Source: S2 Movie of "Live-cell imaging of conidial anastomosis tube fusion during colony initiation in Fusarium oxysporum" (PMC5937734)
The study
The authors incubate microconidia (small asexual spores) of F. oxysporum f. sp. lycopersici in liquid media in glass-bottomed slide chambers, vary the culture conditions, and use live microscopy to study the spores, the germlings that grow from them, and how these behave towards the glass surface and each other.

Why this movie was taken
It is part of the basic description of spores in 1% potato dextrose broth plus 25 mM NaNO3. Strain: presumably wild type 4287, the default in the paper. Spores were incubated for about 6 h at 25°C before filming. Single panel, transmitted light (brightfield or DIC; the caption does not say which), no fluorescent marker. One image every 30 s over 233 min; the clock printed top left counts from the start of filming. The two white circles were added by the authors to mark regions of interest. Scale bar 10 µm.

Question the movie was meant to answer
How do individual spores and germlings change in position, movement and shape over about 4 h, and what, if anything, happens between neighbours, inside and outside the circles?

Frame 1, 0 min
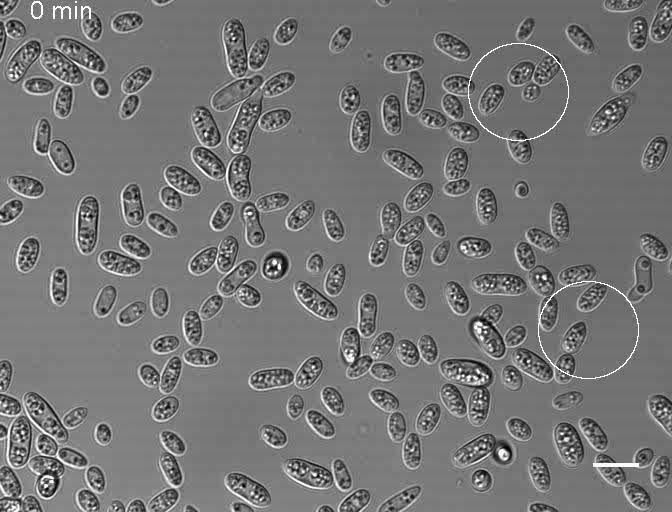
These are microconidia, the small, mostly single-celled asexual spores of *F. oxysporum*. A spore germinates by taking up water, restarting metabolism and swelling, then directing wall and membrane secretion to one site, where a germ tube emerges. The spores have no flagella, so a loose one can be moved only by currents, Brownian motion or pushing from neighbours; adhesion to the glass or to another cell would stop it. In other work on this species, germlings also fuse through short conidial anastomosis tubes, which join their cytoplasm. The movie therefore tests when spores become anchored, where they grow out, and whether neighbours merely touch or actually connect.

After about 6 h in medium, nearly all the cells are still oval to rod-shaped, roughly 4–13 µm long, with no long germ tubes. The longest cells and a few waisted ones, such as the pale-ended cell near the centre, may have begun polar outgrowth, but could simply be larger or septate conidia. Most are packed with granules and round inclusions, probably vacuoles and lipid reserves. Most lie flat in one focal plane, so they have settled, though one frame cannot show adhesion. Many touch, including a pair in the upper circle, but contact alone is not fusion.

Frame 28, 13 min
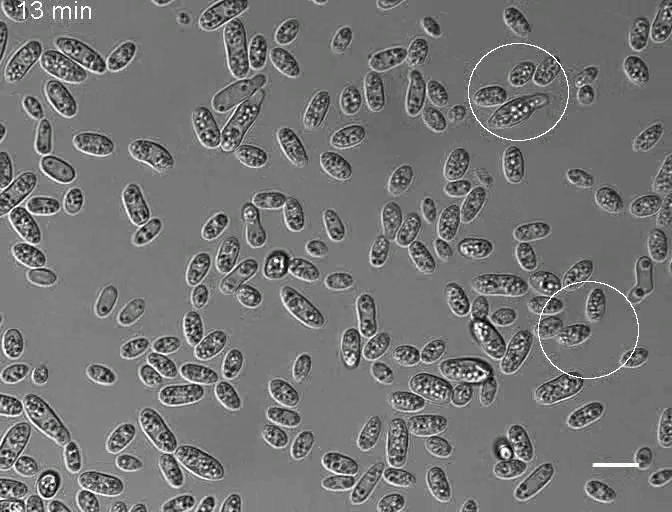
The spores have settled onto the glass, but most have not stuck to it. Within 2 min many granular conidia have already shifted and turned, neighbours moving in different directions, and by 13 min most local groupings have reshuffled. Brownian motion, perhaps with weak currents, probably explains this: uncoordinated steps of several micrometres in minutes suit unanchored cells of this size.

A minority hold their places: two smooth neighbouring spores, the waisted cell, several strongly refractile cells and the touching pair in the upper circle. They are probably adhered, though some could be dead or stuck debris-like cells. Another smooth spore swivels through a large angle almost on the spot, as if tethered at one point, while a third smooth spore wanders off, so appearance alone does not predict anchoring.

A large tapered conidium drifts roughly 20 µm into the upper circle by about 7 min and stays there, still turning. Its arrival shows encounter, not attraction or fusion. No germ tube has clearly lengthened.

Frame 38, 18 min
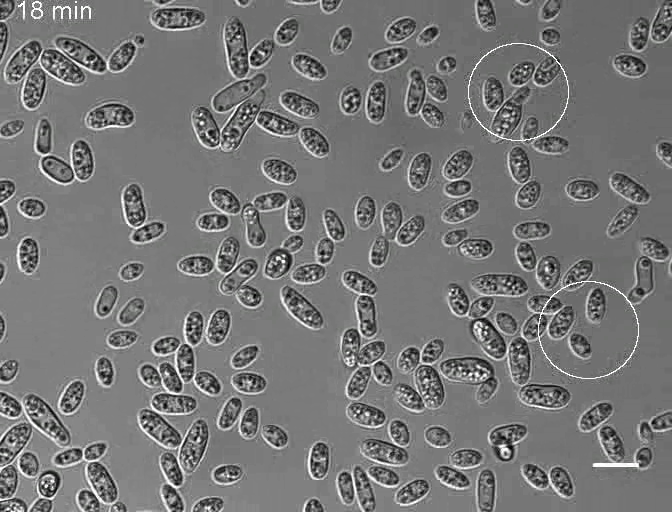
Anchorage still divides the population: most conidia keep jostling and swapping neighbours, while the same minority stay put, including the two smooth spores and the touching pair in the upper circle. The tethered smooth spore swings one way and then back, with no net direction, which fits thermal motion about a small adhesion site better than a steady current.

Some contacts outlast the reshuffling. A small spore stays at the end of a longer rod-shaped one while turning there. Cell-to-cell stickiness could hold it, as could separate attachment to the glass; its free turning argues against a rigid bridge.

The tapered conidium pivots within the upper circle, bringing its narrow end close to the resident pair. That neck may be an early germ tube, but its apparent change in length probably reflects tilt, and no growth or fusion is clear.

Several of the strongly refractile cells now look like ordinary granular conidia, so the earlier suggestion that they were dead is weaker; changing tilt or focus is more likely.

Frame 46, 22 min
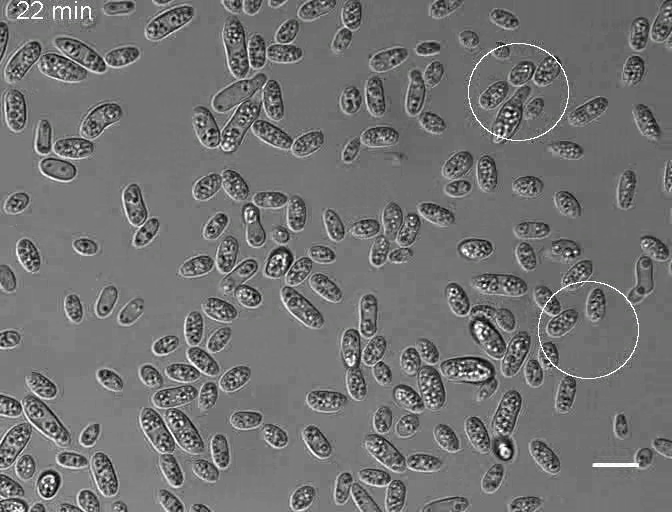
Anchorage is still patchy, and touching does not by itself hold cells together. A granular conidium that had been resting against the very refractile body near the scale bar comes away, and a longer rod-shaped conidium swings in and touches the same body, which barely moves. Brownian encounters with a fixed obstacle explain this exchange without attraction or fusion.

In the lower circle, one of three spores drifts out within about 2 min while the other two stay; one of those turns in place, as a cell held at one point would. In the upper circle the pair and the tapered conidium hold, and their granular neighbour pivots without leaving, so this conidium has probably begun to anchor too. The small spore at the end of the rod-shaped one also still turns without detaching.

Granules brighten in many cells at once, including stationary ones, which fits a focus shift rather than new reserves. No neck or cell has clearly lengthened, so polar growth remains undetected.

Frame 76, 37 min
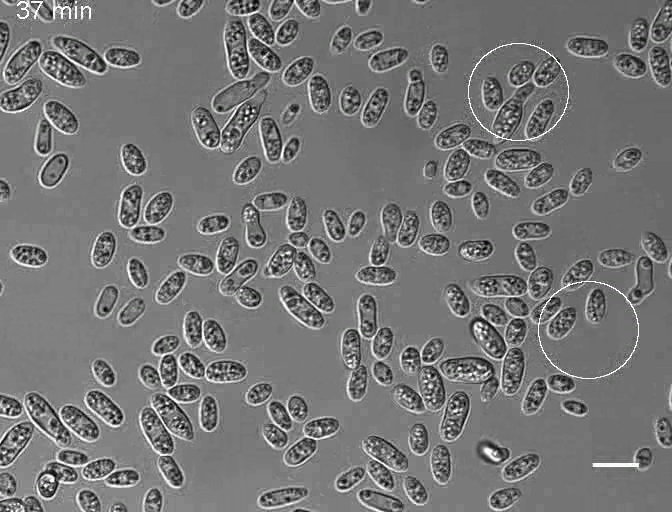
Adhesion is still selective: the anchored minority keeps its places while loose conidia wander among them. In the lower circle the two residents stay put as other spores pass through or alongside. Many holders are large conidia, perhaps further toward germination and stickier, though small spores hold too and some large ones drift, so size alone does not decide it.

The tapered conidium in the upper circle now keeps nearly the same pose, its narrow end pointing between the resident pair. Its neck persists throughout, making a real outgrowth or tapered shape likelier than tilt. It has not clearly lengthened, and no join to the pair is resolved. A rod-shaped conidium outside that circle, only tapered before, now carries a small round knob pinched off at one pole, probably the first stage of a germ tube.

The refractile body near the scale bar swings from compact to elongated, so it was not a fixed obstacle; it is probably a conidium tethered at one end and tipping over. The rod touching it drifts away and another conidium takes its place, so such contacts are reversible and probably chance traffic.

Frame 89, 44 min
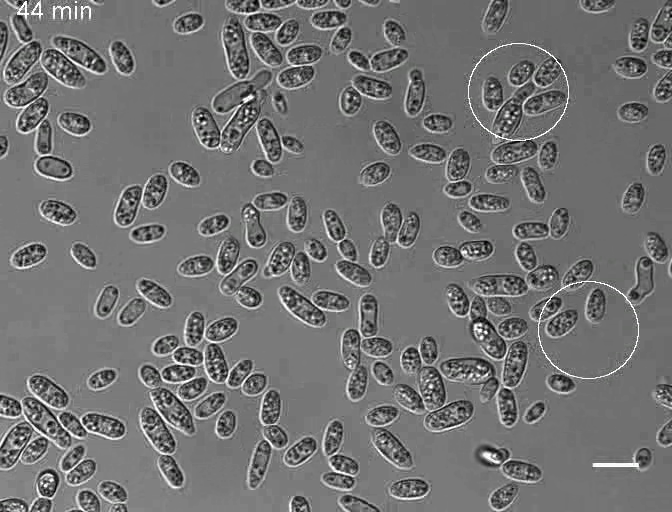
Adhesion still sorts the population and no further polar growth is measurable over these 7 min: anchored conidia hold their places and loose ones drift past. In the upper circle the pair and tapered conidium stay put, while their granular neighbour rocks back and forth before ending nearly crosswise to its starting pose. Such reversals fit a weak tether at one point, so its anchoring remains incomplete. The neck neither lengthens nor visibly joins the pair. The lower-circle residents also hold.

One small spore appears to travel well over 20 µm within about 5 min, reaching the large necked conidia. That is far for diffusion alone near glass, so a weak local current probably helps. It turns strongly refractile on the way and at 44 min lies over the long smooth cell, so it is probably being carried above the settled layer, tipped upright, rather than dead.

Two large granular conidia at lower left meet end to side and separate again within about 2 min, so this contact formed no lasting bond.

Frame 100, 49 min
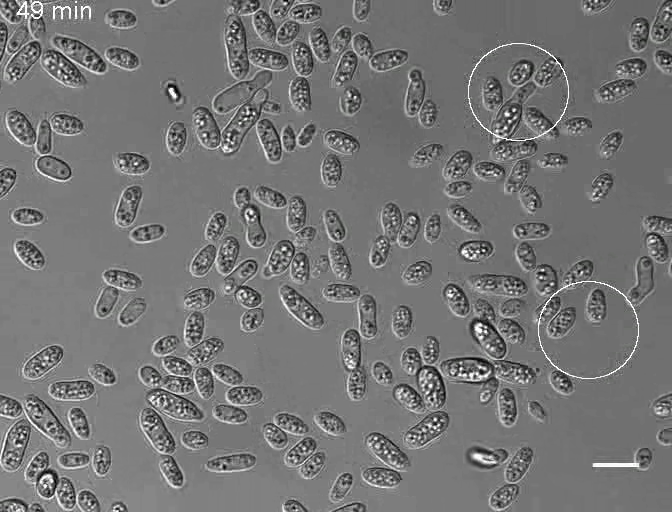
Adhesion is still too weak to hold most conidia, and contacts keep forming and breaking. In the upper circle the pair and tapered conidium stay put, but their granular neighbour turns and slides about 4 µm toward the rim. Its tether has probably slipped or broken, so the 22-min suggestion that it was anchoring now looks too strong. The lower-circle residents hold.

The two anchored smooth spores barely move while a granular conidium works around them and ends lying across their upper ends, where it could stick or drift off again. At lower left, two large conidia swing away from a long stationary one, again showing that large size does not ensure attachment. The small, strongly refractile spore apparently passes over the long smooth cell and moves about 14 µm farther the same way within 1.5 min, so it was carried past above the settled layer rather than bound.

Granules brighten in nearly every cell at the end, which fits defocus rather than metabolism. No neck has clearly lengthened and no fusion is visible.

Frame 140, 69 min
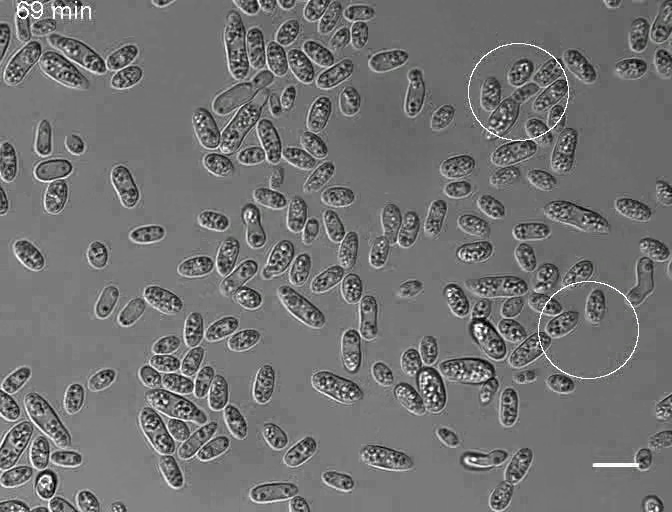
Polar outgrowth now becomes visible in an anchored cell. The long granular conidium at the top of the upper central cluster pushes out a blunt, nearly granule-free bump from its free pole between about 53 and 62 min, while its other end stays put. A smooth apical dome of this kind is what a young germ tube looks like as secretion adds wall at one site. The knob on the rod outside the upper circle also persists.

Attachment remains patchy. The rod-shaped conidium beside a small spore swings away at about 60–62 min and ends roughly 4 µm off, while the small spore stays exactly where it was. The small spore was therefore held by the glass, and the contact was no bridge. The granular conidium across the anchored smooth spores also moves off.

A conidium about 14 µm long drifts in from the right and keeps turning, and a small, strongly refractile spore apparently travels out at the left within about 7 min, too directed for diffusion alone, so a local current probably helps. In the upper circle, more conidia gather beside the resident pair and the tapered conidium, which hold. Both lower-circle residents stay, one pivoting. No fusion is visible.

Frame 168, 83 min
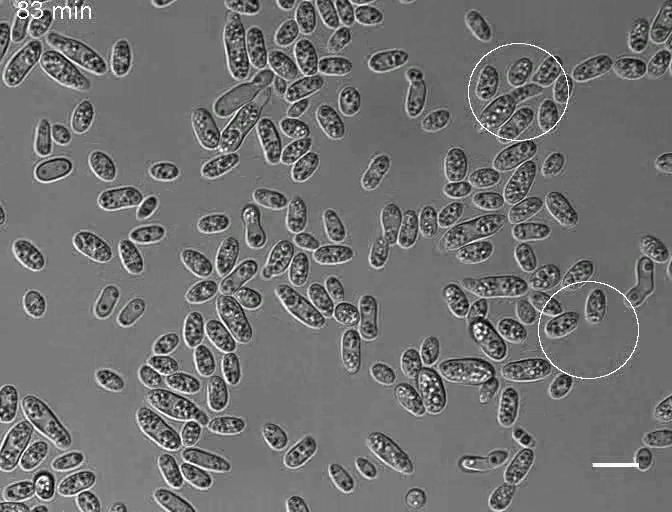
Loose conidia are still reshuffling, and two large ones slow against cells that are already anchored. The conidium about 14 µm long travels roughly 15 µm by about 76 min, meets stationary neighbours, then keeps creeping another 6–7 µm past them. A second large conidium from below the central group drifts and turns for more than 25 µm, ending against the fixed cells. Crowding or weak stickiness could slow the first; the second has only just arrived. Both move the same general way, so a weak current probably adds to Brownian motion.

In the upper circle, the tapered conidium turns slightly between about 76 and 81 min, so its anchor has some give. Its neck looks slightly longer, but by only about 1 µm, which tilt or focus could explain. Smaller spores change places around it without visibly joining.

The granular conidium at the top of the upper central cluster keeps its polar bump, which now contains a small inclusion and is set off from the body by a shoulder. That supports a true, cytoplasm-filled outgrowth. The lower-circle residents and the waisted cell hold their places and shapes, and no fusion is visible.

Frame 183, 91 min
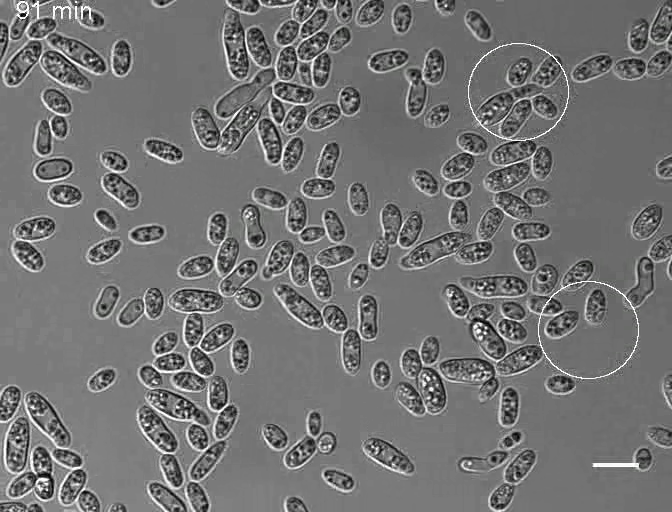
Both large conidia that had come to rest against anchored cells move on, so the contact seen at 83 min was not durable adhesion. The first slides about 9 µm by roughly 88 min, then pauses. The one below the central group rolls crosswise and shifts about as far. A rounded spore, probably standing on end, travels more than 20 µm over the interval to reach a small group, in roughly the same direction. That shared direction strengthens the case for a weak current added to Brownian motion.

Anchored cells act as passive obstacles. A granular conidium meets a stationary one by about 87 min and pivots against it, while another drifts up to one of the smooth spores; neither anchored cell is displaced.

In the upper circle, small neighbours leave while the pair and the tapered conidium stay. The lower-circle residents and the bent and waisted cells hold position, and the polar bump on the upper cluster conidium advances by well under 1 µm. Growth is therefore too slow to measure over 8 min in most cells, and no fusion is visible.

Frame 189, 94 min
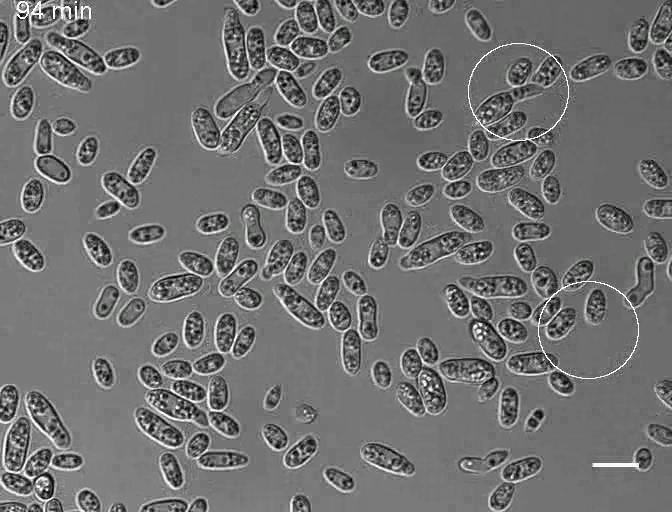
Transient contact still dominates over adhesion, and two encounters from the last note come apart. The granular spore that had drifted up to a smooth spore separates within about 30 s and wanders off, while the two smooth spores stay put. The rounded spore that had joined a small group moves gradually away, about 8 µm, and ends blurred, as though it has tipped or lifted slightly off the glass. A large conidium at the edge of the central cluster swings and shifts about 5 µm, so crowding had not fixed it. Beside it, the waisted and knobbed cells hold position and length. A small spore nearby shuttles back and forth, which fits thermal motion better than steady current.

In the upper circle, a small neighbour leaves and another turns, exposing the tapered conidium's neck more fully. It looks more distinct, but without clear lengthening or a join to the resident pair. In the lower circle both residents hold, one pivoting in place. Outgrowth and fusion remain undetected.

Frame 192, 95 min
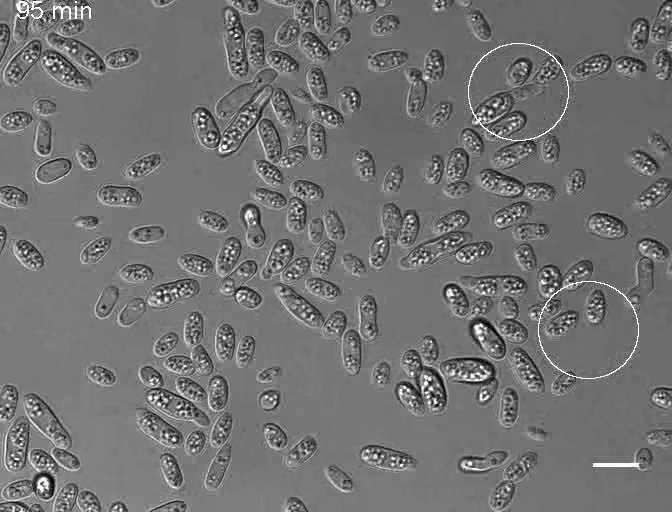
The conidia remain a mix of anchored and freely jostling cells, with no sign of growth in this minute. One rod-shaped conidium near the lower cluster swings steadily from lying flat to nearly upright in the view, and another beside the lower circle pivots by about 45°, so neither is rigidly held. The smooth pair, both circles' residents and the bent, waisted and knobbed cells keep their places.

Granules brighten abruptly in almost every cell, anchored or loose, because the focus shifted; this is not reserves being mobilised. The shift shows that cells sit at different heights: a rounded spore snaps into a sharp ring while sliding about 8 µm, fitting a spore standing on end.

In the upper circle, the tapered conidium's neck fades while its body stays crisp, so the two probably lie at different heights. Its greater distinctness at 94 min may therefore have been partly focus rather than a neighbour uncovering it. No fusion is visible.

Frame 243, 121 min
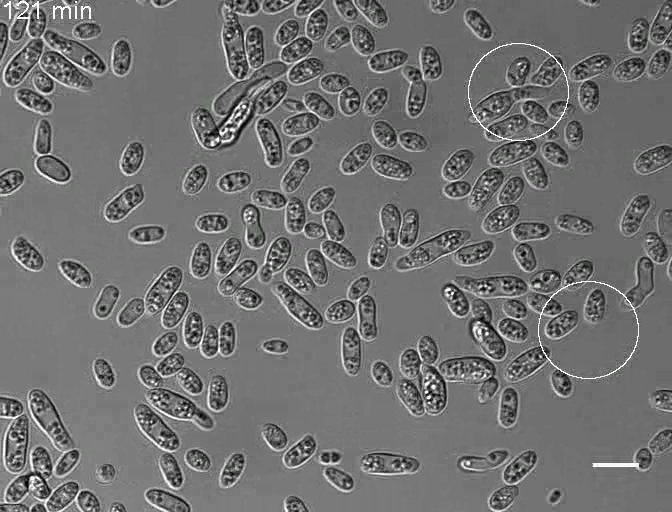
Polar growth now shows in more of the anchored cells. In the upper central cluster, the long smooth cell advances its narrow end by about 2–3 µm, fairly steadily, while its other end barely moves. One-ended lengthening fits a germ tube, with secretory vesicles probably delivering wall and membrane to that tip, although tilt could contribute. The granular conidium above it extends its polar bump into a short tube whose tip turns bright and blurred, so it is probably rising off the glass. The necked conidium beside the smooth cell turns strongly refractile, probably because it tilts.

The bent cell beside the lower circle and a large conidium in the lower-left group also show more distinct narrow ends, perhaps 1–2 µm longer. A gradual focus shift sharpens outlines and turns granules from bright to dark everywhere, so these are weaker cases.

In the upper circle, the tapered conidium's neck is clear again, running between the pair without a resolved join, so its fading at 95 min was largely focus. Small spores move in beside it. The lower-circle residents hold, while many other conidia still drift and pivot, so adhesion remains selective.

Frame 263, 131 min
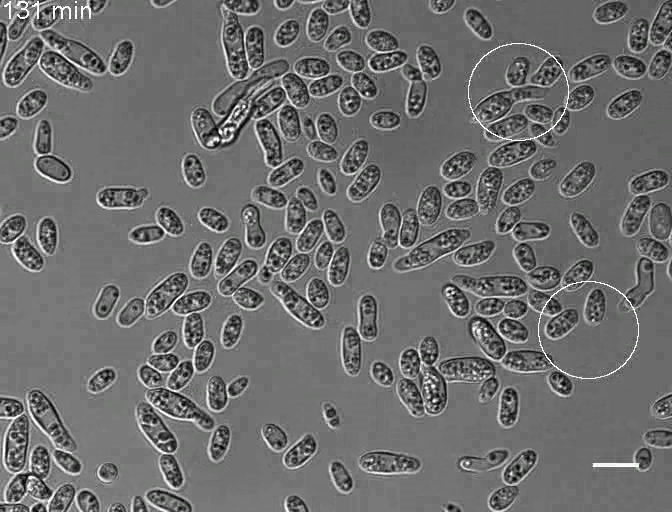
Germ-tube emergence is caught in a loosely held cell. A rod-shaped conidium left of the central group, smooth-ended at about 112 min, has a slight corner at one pole by 121 min and a plain round knob by 124 min, about 1–1.5 µm long at 131 min. The knob stays with the same end as the cell swings through about 90° without travelling far. It is therefore part of the cell, and polarity can be set while attachment is still loose.

The bent cell beside the lower circle may push its narrow end another 1 µm or so toward the circle, modestly supporting growth there. The long smooth cell gains under 1 µm. In the upper circle, the tapered conidium's neck keeps its length, with no resolved join to the pair; the left member of the pair looks more drawn out at the end facing the neck.

A long conidium near the lower circle swings upright, then across by about 126 min, and stays end to end with an anchored rod; this is contact, not evidence of fusion. Both lower-circle residents hold, while loose spores keep reshuffling.

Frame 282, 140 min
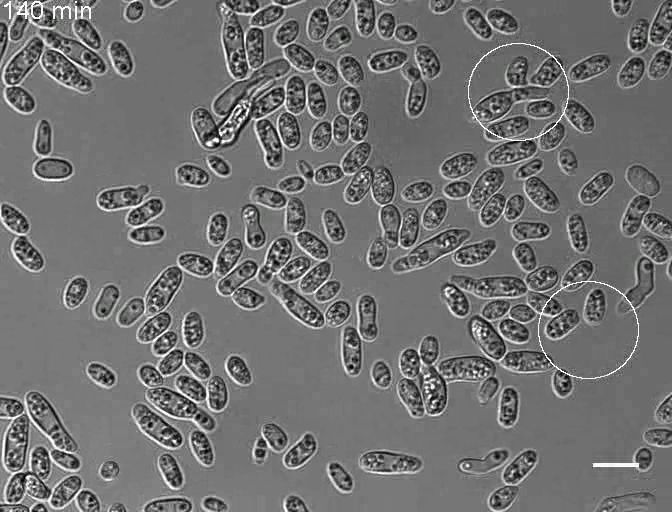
Little outgrowth is measurable over these 9 min, while loose conidia keep moving around the anchored ones. The rod with the end knob still swings from lying flat to upright and back without travelling, and the knob stays at the same end. That supports a real polar bump on a cell held near one point, but the bump has not clearly lengthened. The bent cell's faint tip lies at most 1 µm nearer the lower circle, within focus uncertainty.

A small two-lobed conidium travels about 17 µm by 136 min, then settles beside a stationary spore. Its lobes move as a unit, so it is probably septate or constricted. At lower right, a long pale germling drifts in from about 134 min, turning as it goes: a short granular body bears tube-like arms on both sides. It has evidently germinated from both ends without being attached here, so long outgrowths do not by themselves anchor a cell.

The end-to-end pair near the lower circle remains in contact. The tapered neck in the upper circle and the residents of both circles also hold, the left upper resident bulging toward the neck, with no visible fusion.

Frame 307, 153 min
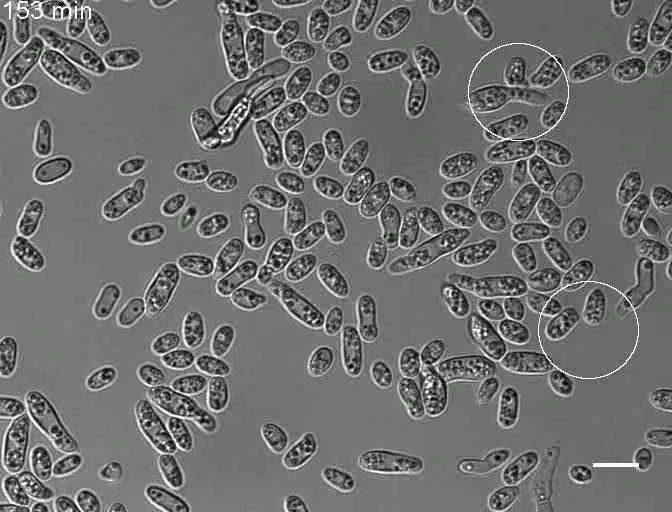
The tapered conidium in the upper circle pivots about 15–20°, body and neck together, while the resident pair stays put. That supports a neck continuous with its own body and argues against a rigid bridge to the pair. From about 147 min small round inclusions, probably vacuoles or lipid droplets, stand out in the neck, as expected if it is a cytoplasm-filled outgrowth; focus could have revealed them. The cell looks at most 1 µm longer. Beside it, the left member of the resident pair now bears a small stub at its lower corner, pointing into the gap between its partner and the neck.

A large pale, smooth cell drifts about 15 µm and slows against the group below the upper circle. At lower right the pale two-armed germling reappears and turns upright beside anchored cells. Both are unattached or nearly so, which favours a weak current, while granular conidia around them still jostle locally.

The small two-lobed conidium leaves its neighbour within about 2 min, so its settling was temporary. The rod keeps its knob at the same end as it swings. The lower-circle residents lie about 1 µm apart, and the bent cell holds, with no visible fusion.

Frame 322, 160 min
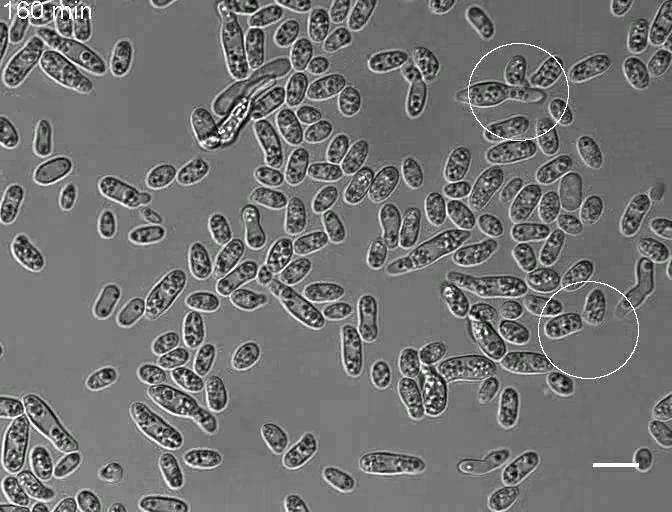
The tapered conidium in the upper circle now appears to be polarised at both ends. A pointed extension projects roughly 3 µm from the pole opposite its neck. It was already faint at 153 min, so the cell has probably levelled or focus has changed, rather than all of it growing in these 7 min. A second secretion site would explain it. The neck's rounded end shows as a free tip beyond the resident pair, which argues against fusion there. The stub on the left resident persists between its partner and the side of the neck; the three lie close enough to touch, but no join is resolved.

The rod with the end knob swings through well over 45° and back without travelling, and the knob stays at its pole. The knob looks slightly more constricted off, but no clear extension is measurable. A narrow spore wanders about 8 µm to end beside it, fitting a chance encounter.

The pale germling at lower right tumbles crosswise and drifts out by about 157 min, so its stop beside anchored cells was not adhesion. In the lower circle one resident pivots until its blunt end lies almost against the other.

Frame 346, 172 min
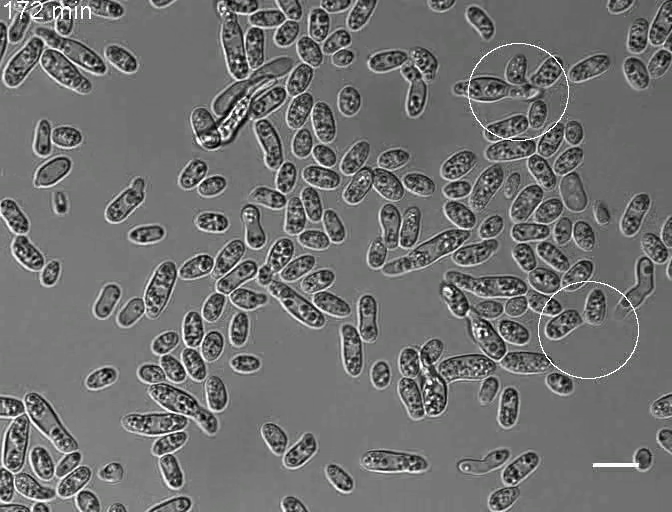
Neighbouring cells now aim narrow ends at each other in both circles. In the lower circle, the resident that had been pivoting draws out the end facing its partner into a point, which touches the partner's base by about 168–172 min. In the upper circle, the narrow ends of the resident pair converge on one dark spot against the tapered conidium's neck. Outgrowths directed at neighbours suggest early conidial anastomosis tubes, but brightfield shows contact only, not fusion.

The tapered conidium makes a stronger case for polarity at both poles. The extension opposite its neck has a clearer, rounded outline, as expected of a young germ tube. It reaches only about 1 µm farther out, while the neck tip sits slightly farther in, so the whole cell has probably shifted or tilted rather than grown. The neck tip ends more refractile.

The knobbed rod swings steeply upward after 168 min with its knob at the same pole and its length unchanged, so a loosely held cell keeps its polarity. A large anchored conidium left of the lower circle has pushed out a narrow refractile tube. At lower left, a long conidium swings crosswise and ends against an anchored necked cell.

